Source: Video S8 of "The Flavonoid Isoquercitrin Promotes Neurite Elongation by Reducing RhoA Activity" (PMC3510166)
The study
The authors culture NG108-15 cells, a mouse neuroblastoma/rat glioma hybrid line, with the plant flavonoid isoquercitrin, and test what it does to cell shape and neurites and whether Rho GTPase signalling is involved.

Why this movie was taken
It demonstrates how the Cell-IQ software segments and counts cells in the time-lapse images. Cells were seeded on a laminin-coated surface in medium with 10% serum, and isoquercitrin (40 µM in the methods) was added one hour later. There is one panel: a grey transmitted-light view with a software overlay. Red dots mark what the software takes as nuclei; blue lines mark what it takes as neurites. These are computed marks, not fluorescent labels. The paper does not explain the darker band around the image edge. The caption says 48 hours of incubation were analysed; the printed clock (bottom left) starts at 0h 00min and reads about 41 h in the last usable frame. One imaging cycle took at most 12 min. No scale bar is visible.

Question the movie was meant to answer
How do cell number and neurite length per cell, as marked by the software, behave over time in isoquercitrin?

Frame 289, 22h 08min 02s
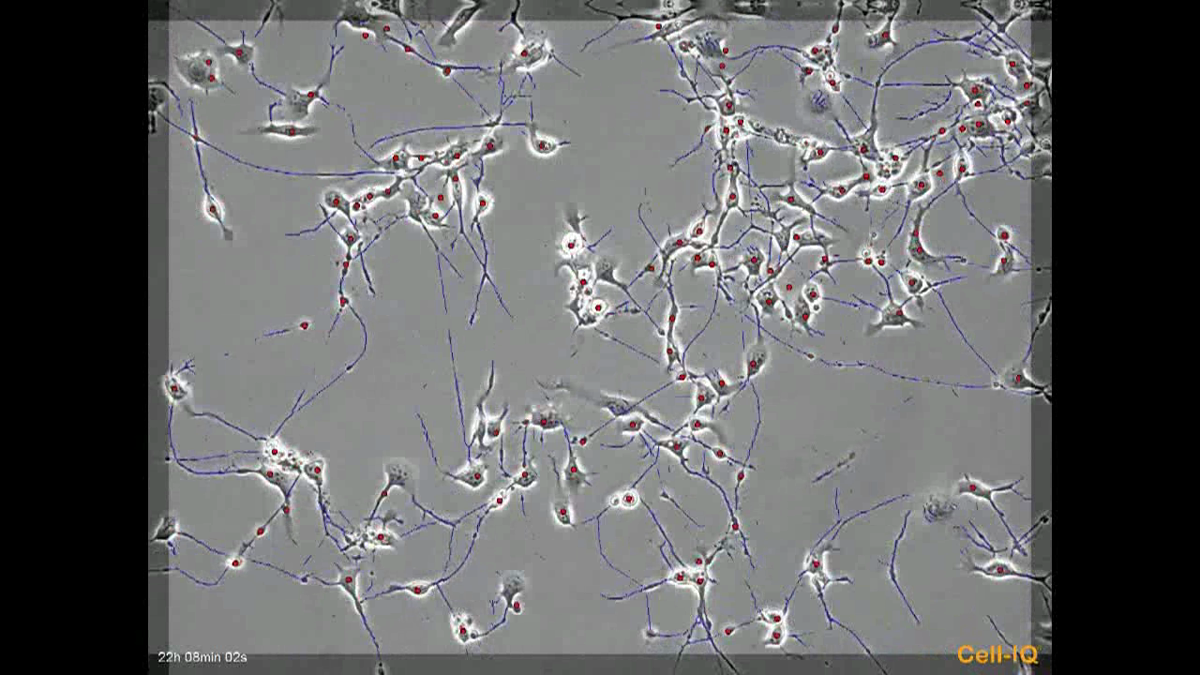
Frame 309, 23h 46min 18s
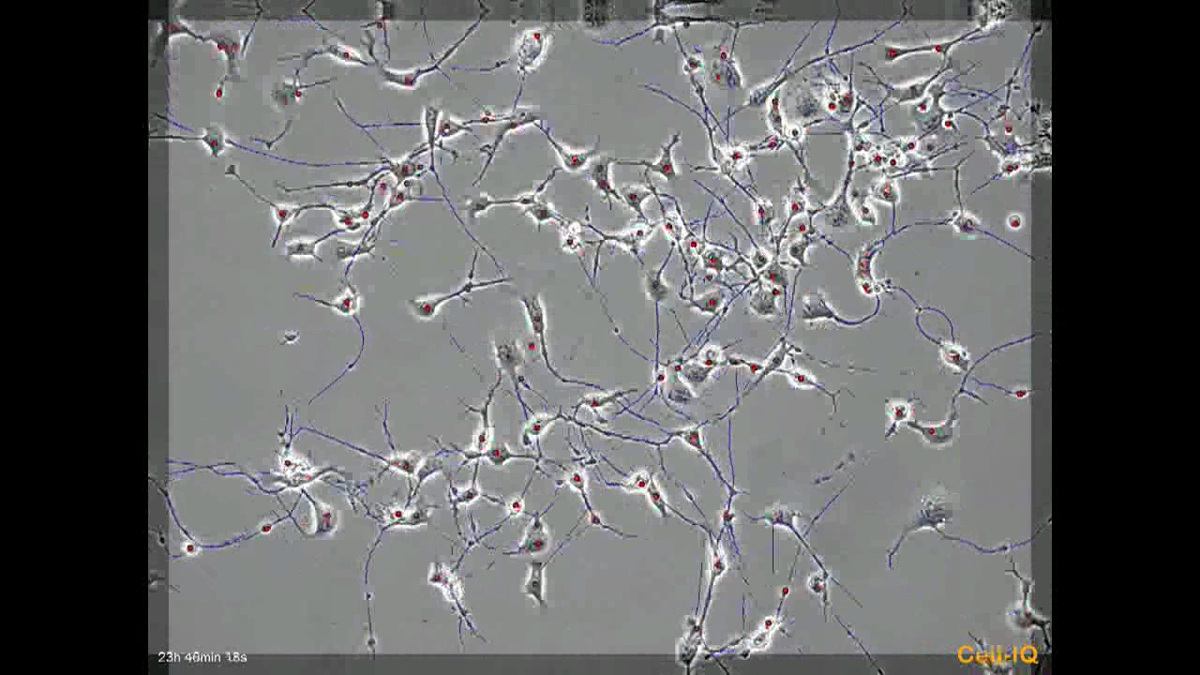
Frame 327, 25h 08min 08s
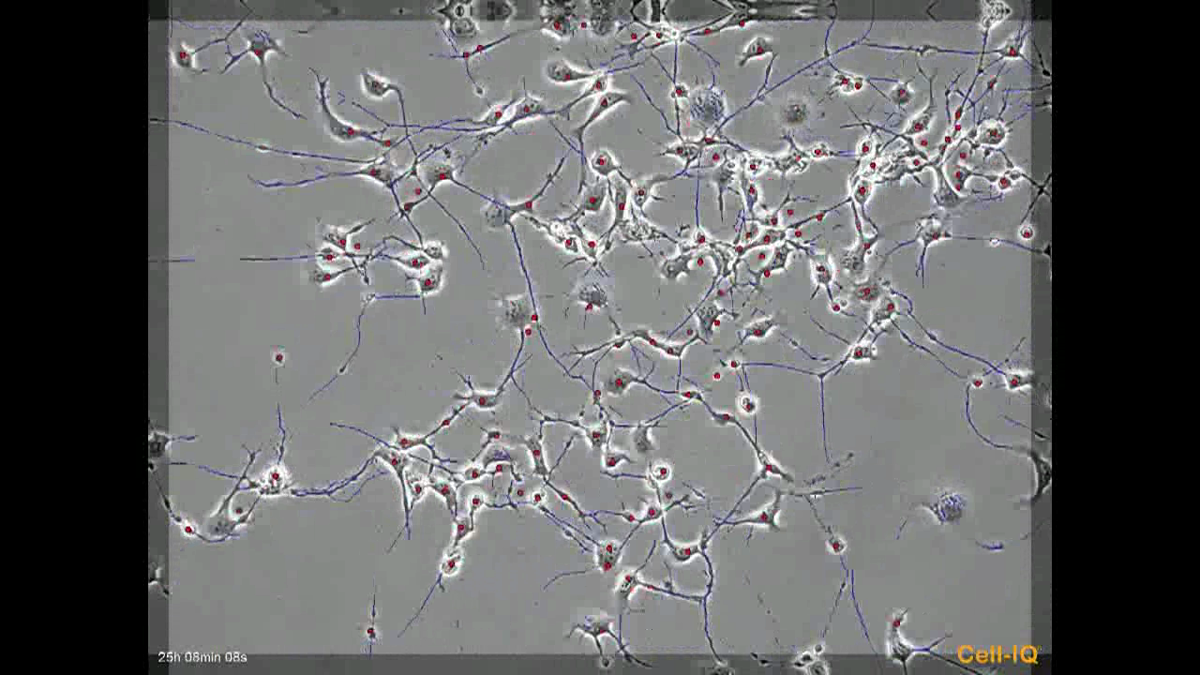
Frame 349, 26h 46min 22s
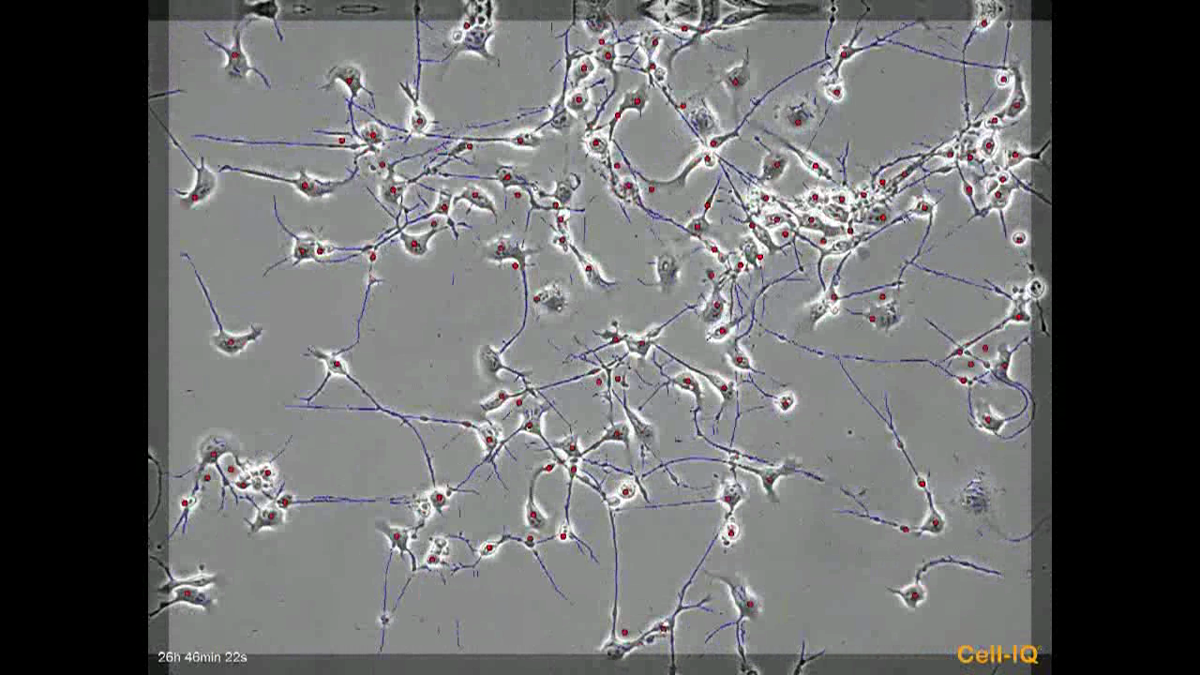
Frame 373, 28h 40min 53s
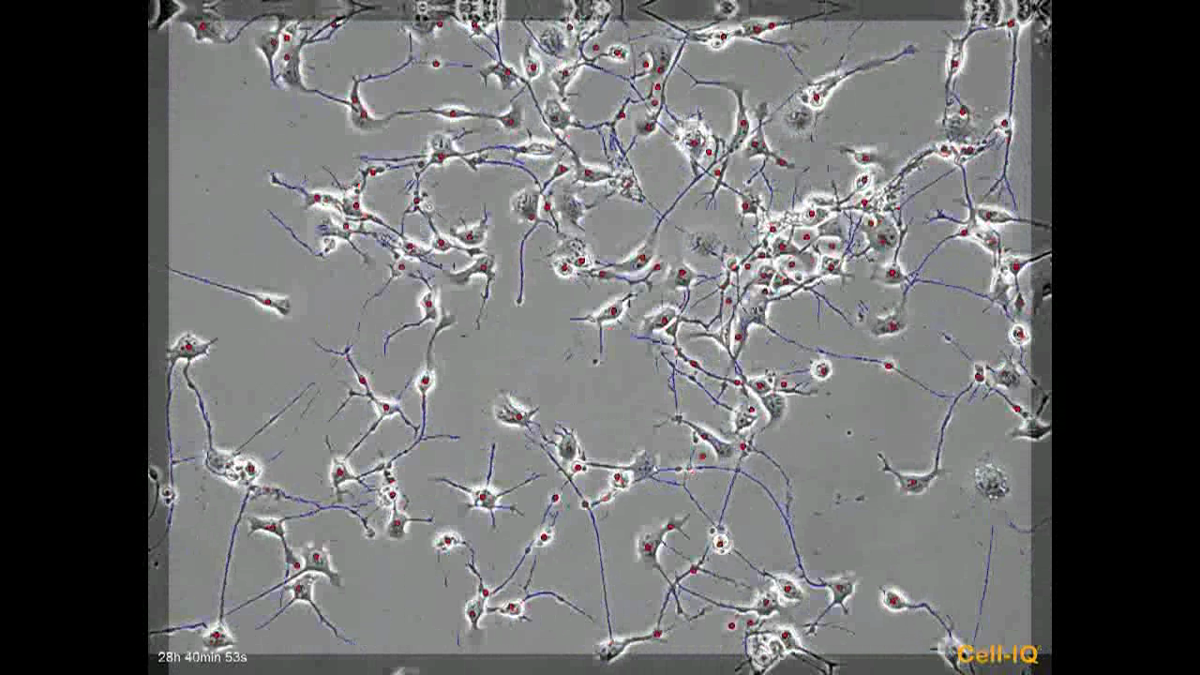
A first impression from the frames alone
One flat, speckled cell hardly moves for about half a day while its neighbours repeatedly rearrange, and it usually carries no nuclear mark. Seen in frames: a round, halo-free, granular cell lies at almost the same place in nearly every close-up from about 22-24 h to about 37 h, with only a slow leftward drift. Around it, cables form, open and re-form. In most of these images I see no nuclear mark on it. Inference: it has left the motile, neurite-pulling state, perhaps through strong spreading, senescence, a glia-like state from the glioma parent, or slow decline. If such cells are missed routinely, the software omits a growing non-neuritic class, which biases neurite length per cell upward late in the movie. Identity rests on position across sparse images.

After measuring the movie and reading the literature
Flat, slow cell that counting software usually skips
One flat, grainy cell crept only about 110 pixels in 16 hours and the counting software marked it in 2 of 61 images, but one of the three flat cells followed for long started moving again, similar cells occur without the drug, and neurite length per cell did not rise late in the movie.

What could not be settled comes first: nothing here labels nuclei, DNA or lineage; flat cells were not counted in drug versus control; ten neighbours were not tracked individually.

The cell is real and is one cell. The file repeats each image, so I used one frame per distinct image. It can be followed from about 22 to 38 h as a round, granular, halo-free body. It was almost fixed for nearly six hours (8 px net, frames 321-396), then crept left and down, 108 px net by 485. Its median step was 3.6 px per image against about 10 px for linked dots. Yet over 4.4 h windows it moved no less than the slow dots that stayed linked, and its bright neighbour also stayed put, so slowness is not its private property. The software marked it in 2 of 61 images and early on drew false neurites inside it.

Three flat cells were followed for long. The target was never seen to resume migration. A second, at the right edge, sat flat for hours, became a marked, haloed crescent at frames 399-407, moved, and flattened again with processes attached. The third, in S3, went from process-bearing to flat and stayed from 35h50 to 43h30, rounded up for about 20 minutes and respread as one cell; aborted mitosis or contraction would both fit. So return to motility was seen in 1 of 3. That shows that the flat form need not be terminal or neurite-free, but does not decide it for the target. Flat round cells also occur in the untreated control, although not followed there for more than 2-3 h. A haloed crescent cell at the target's spot one image before it appears flat suggests fast entry; identity is inferred. Senescence, a glia-like type or polyploidy remain untested.

The proposed bias is not supported as stated. By eye 3-8 flat cells lack a mark in each of three frames, against roughly 110-125 dots, so some undercount exists. About a tenth of 120 sampled dots sit on background, varicosities or debris, the opposite error. Overlay length per dot falls from about 50 to 35-41 px, and the paper's Fig 3A is a plateau near 40 micron.

The passages read or searched in the paper mention no flat cells or missed nuclei. Nearest known work: flat S-type neuroblastoma cells (PMC2647534) and shape switching in Schwann cells (PMC3522601). New is little more than the timing and one reversal in this line.

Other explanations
1. Senescence or terminal arrest: about 15% for the target. For: flat, granular, slow, no return seen in 2 of 3 cells; isoquercitrin lowers BrdU signal by 25% (paper). Against: apparent onset within 16 min (identity inferred), reversal in the second cell.
2. Glia-like or S-type subtype: about 10%. For: neuroblastoma lines contain large flat S cells (PMC2647534). Against: entered and left within hours in 1 of 3; no staining either way.
3. Slow decline or death: about 5%. Against: no blebbing or shrinkage for about 16 h, and it creeps.
4. Polyploid or failed-division cell: about 10%. For: 1 event in S3, flat at 43h30, rounded and refractile at 43h40-43h50, a single flat cell at 44h00. Against: about 20 min is short for mitosis; transient contraction fits; no such rounding in the target in its 61 images.
5. Different cells passing through, or repeated frames: excluded by distinct-image tracking.
6. Late upward bias in neurite length per cell: not supported. Overlay length per dot falls from about 50-52 px (frames 41-200) to 35-41 px (321-534). By eye 3-8 flat cells lack a mark in each of 3 frames, against roughly 110-125 dots, so some undercount exists; about a tenth of 120 sampled dots lie on background, varicosities or debris, which pushes the other way. These are rough single-reader counts; the net sign is not settled.

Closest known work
Nearest opened: PMC2647534 (passages): flat, substrate-adherent S-type beside neurite-forming N-type neuroblastoma cells. Same: flat versus neuritic forms. Differs: human lines with markers, conversion over about a week; here hours, no markers.
PMC3522601 (opened, passages): Schwann cells switch between motile shapes within half an hour; multipolar ones are slow. Same: reversible shape-motility switching. Differs: primary glia, no flat round stationary form in the passages read.
PMC3866173 (abstract only): low-contrast phase images of astrocytes are hard to segment. Same kind of detection problem.
PMC11090133 (abstract only): M phase without cytokinesis; relevant only to the one S3 event.
Six searches gave no report in NG108-15. Left as new: only the timing and one reversal of the flat state in this hybrid line, and the missed marks in this particular overlay.

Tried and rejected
Late rise in overlay length per dot: looked for, found a fall. Repeated frames as cause of apparent immobility: rejected. Long-window comparison with linked dots: went against the target being exceptional, though survivor-biased. First tracks C and D, the second flat cell's automatic track after 396, and the S2/S3 tracks where tiles show the cell was lost locked onto wrong objects; those stretches were discarded and the second flat cell and S3 cell followed by eye. Stage drift was not measured separately; the 8 px stretch at 321-396 argues against large drift then. No frequency in drug versus control is claimed.

